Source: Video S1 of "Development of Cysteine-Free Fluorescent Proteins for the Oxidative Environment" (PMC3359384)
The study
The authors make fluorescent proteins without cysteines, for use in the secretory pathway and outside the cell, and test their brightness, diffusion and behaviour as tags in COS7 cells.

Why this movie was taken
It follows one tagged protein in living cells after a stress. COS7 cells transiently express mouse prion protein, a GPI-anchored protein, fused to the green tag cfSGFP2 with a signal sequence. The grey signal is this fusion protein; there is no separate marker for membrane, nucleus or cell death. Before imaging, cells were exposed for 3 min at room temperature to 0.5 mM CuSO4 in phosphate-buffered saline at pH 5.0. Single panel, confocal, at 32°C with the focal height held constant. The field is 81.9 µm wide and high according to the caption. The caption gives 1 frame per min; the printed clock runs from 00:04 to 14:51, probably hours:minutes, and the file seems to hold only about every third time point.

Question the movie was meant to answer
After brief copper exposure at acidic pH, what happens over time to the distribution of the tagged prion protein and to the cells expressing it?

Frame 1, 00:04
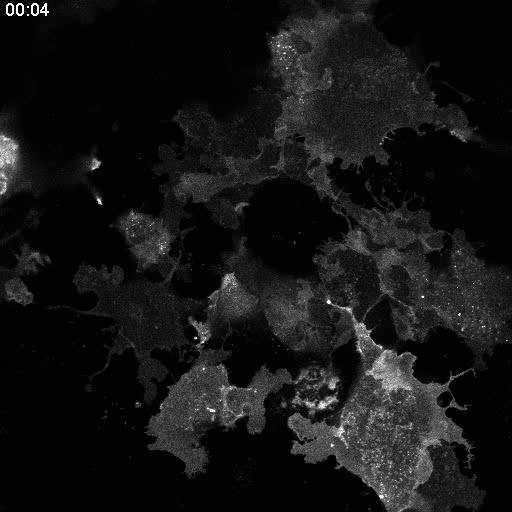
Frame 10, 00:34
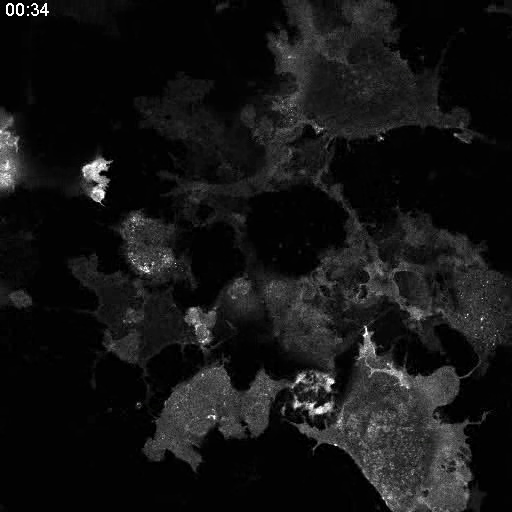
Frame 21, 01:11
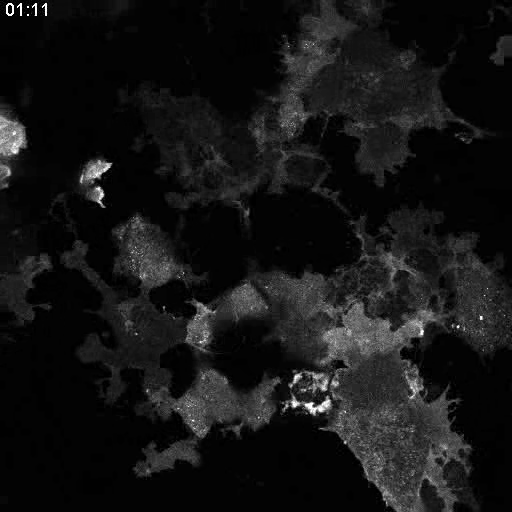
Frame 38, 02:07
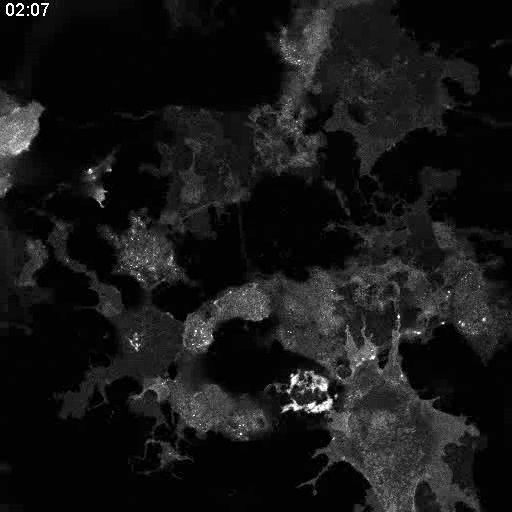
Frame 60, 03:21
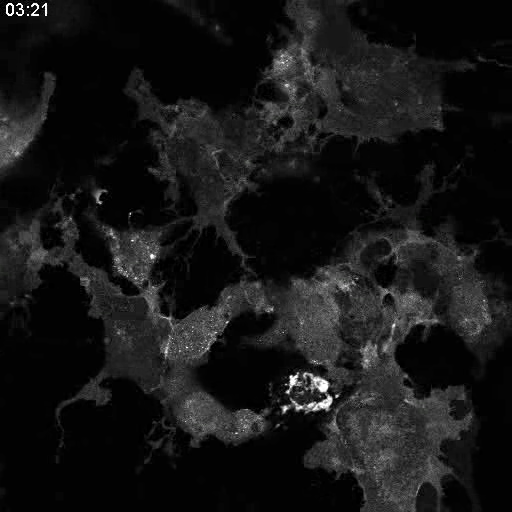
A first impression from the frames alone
Expression order reverses: the brightest spread cell fades while initially dim cells brighten. At 00:04 the large lower cell is among the brightest and most punctate spread cells, while the upper-middle and right-hand cells are barely visible. By about 11:28 the order has turned over: the upper-middle, right-hand and lower-left cells are brighter and more granular than the large lower cell. Bleaching or lamp drift would push all cells the same way, so these do not explain it alone. Late promoter activity and compaction are the simplest inferences. A less ordinary possibility is transfer of the GPI-anchored fusion from neighbours, since GPI proteins are known to move between membranes. The right-hand cell is the best candidate, because it was surrounded by brighter membrane before it brightened. Transfer is not shown.

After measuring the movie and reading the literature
Dim transfected cells overtake the initially brightest cell
Over 15 hours, all four cells seen to be dim when first measurable (of seven tracked in one movie) became brighter per pixel than one large cell that started bright and faded; each cell making and losing the tagged prion protein on its own schedule, plus shrinkage, is the simplest explanation, but the cause is untested.

The decisive tests for cause (synthesis block, z-stack, marked acceptor cells, untreated control) cannot be run on this one movie. What is seen is the reversal.

Of seven tracked cells, four were dim when first measurable: upper-middle, left, right-hand and upper-right. All four end brighter per pixel than the large lower cell. That cell fell from 64 to 45, while upper-middle went 18 to 103, left 25 to 118, right-hand 17 to 118 (from frame 100) and upper-right 33 to 56. The crossings are spread from about 4.6 to 10 h. Jittering the discs keeps the order, with a marginal overlap for upper-right. Background is stable and cells move in opposite directions, so drift or scaling alone does not explain it.

Parts of the first reading do not hold. The small lower-left cell was bright from the start. The right-hand cell is lost in overlapping sheets before about frame 92. Brightening cells are not more granular relative to brightness.

Brightness per pixel is not amount. Summed slice signal rose without shrinkage in two of three named brightening cells: upper-middle 164 to 488 (frames 21-105) and right-hand 211 to 542 (frames 145-214), robust to polygon, threshold and gamma. Against this, the left cell has no net gain from frame 70 to 267, and upper-right's sum falls from 546 to 282 while its level holds. How much late brightening is compaction depends on the unknown gamma: upper-middle falls 488 to 434 as displayed but rises 77 to 112 at gamma 2.2.

Transfer was tested in one cell. The right-hand sheet stayed at 16-20 for 1.5 h beside brighter cells, and is lower toward its bright neighbour. But its clear gain began while still touching that neighbour, so I withdraw the argument that it rose mainly alone. Transfer has precedent in a review and is unlikely here, not excluded.

Asynchronous transient expression against turnover, plus compaction, is the best reading at about 75%; synthesis and the reason for the lower cell's fade are inferred. The nearest paper opened follows differing GFP production in single transfected cells; only this instance is new. The source paper reports aggregates and death, not this; Figures 6 and 7 and Table 1 do not plot it. Interest is low.

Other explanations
1. Transfer of the GPI-anchored fusion as main source (about 8%, raised from 4%). Tested in 1 cell (R) only. For: R's clear net gain (frames 145-194, 211 -> 397) happened while it still touched bright RR. Against: two R sheet patches stayed at 16-20 from frame 92 to 119 (about 1.5 h) beside brighter cells; R is brightest inside and lower toward RR (frame 180: 61 in the middle, 37 or less at the RR side), though fast membrane diffusion makes gradients weak evidence; signal rose further (397 -> 542, frames 194-214) as a gap to RR opened, though a protrusion bridges again near 214. WITHDRAWN: my earlier argument that R rose fastest late without neighbours; the late disc rise is largely concentration in the linear reading, and RR and tethers to LL remained close.
2. Compaction, rounding or thickening alone (about 10%). Against: area grew in UM before frame 105 and in R before 214. For: L after frame 70, and UR's falling sum. Without a z-stack, thickness is open.
3. Drift, bleaching or scaling alone (<2%): cells go opposite ways. Bleaching may add to LL's fall; cfSGFP2 is about twice as photostable as EGFP (Table 1).
4. Overlap as the whole cause (about 3%): real early, but late cells are isolated.
5. Copper-driven clearance in LL: possible, no untreated control.

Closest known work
NEAREST: PMC5775383 (opened in part): single-cell GFP production kinetics after transient transfection in CHO-S; same kind of cell-to-cell difference followed in time. Differs: soluble GFP, suspension cells, no copper, no rank reversal in the passages read. What is left as new is only this instance: a tagged GPI-anchored prion protein in adherent COS7 cells.
PMC10295932 (review, opened in part): cites Liu et al. 2002 for low-efficacy, contact-dependent PrPC transfer between cell lines; makes transfer plausible, does not show it here. Liu et al. was not opened.
PMC2659799 (opened in part): PrPC on shed microvesicles; a possible route.
PMC3359384 (source, opened): shows the movie, does not describe this feature.
Searches 10-12, 16, 17, 22, 23 found no live movie of such a reversal; a limited search.

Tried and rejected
Artefact check for repeats, jumps and background: none that explains it. Following R back to frame 1: rejected, overlapping sheets; the disc at (350,280) in frame 2 is not claimed as R. Relative granularity: not confirmed. Compaction as sole cause: rejected for UM before frame 105 and R before 214, not for L. 'Late brightening is compaction only': weakened, gamma-dependent. 'R rises fastest without neighbours' as evidence against transfer: withdrawn. A jump in L near 3 h: attributed to a neighbour crossing the disc (inference). UR sum before frame 150: not attempted, overlapped. LLc and RR sums were not measured.

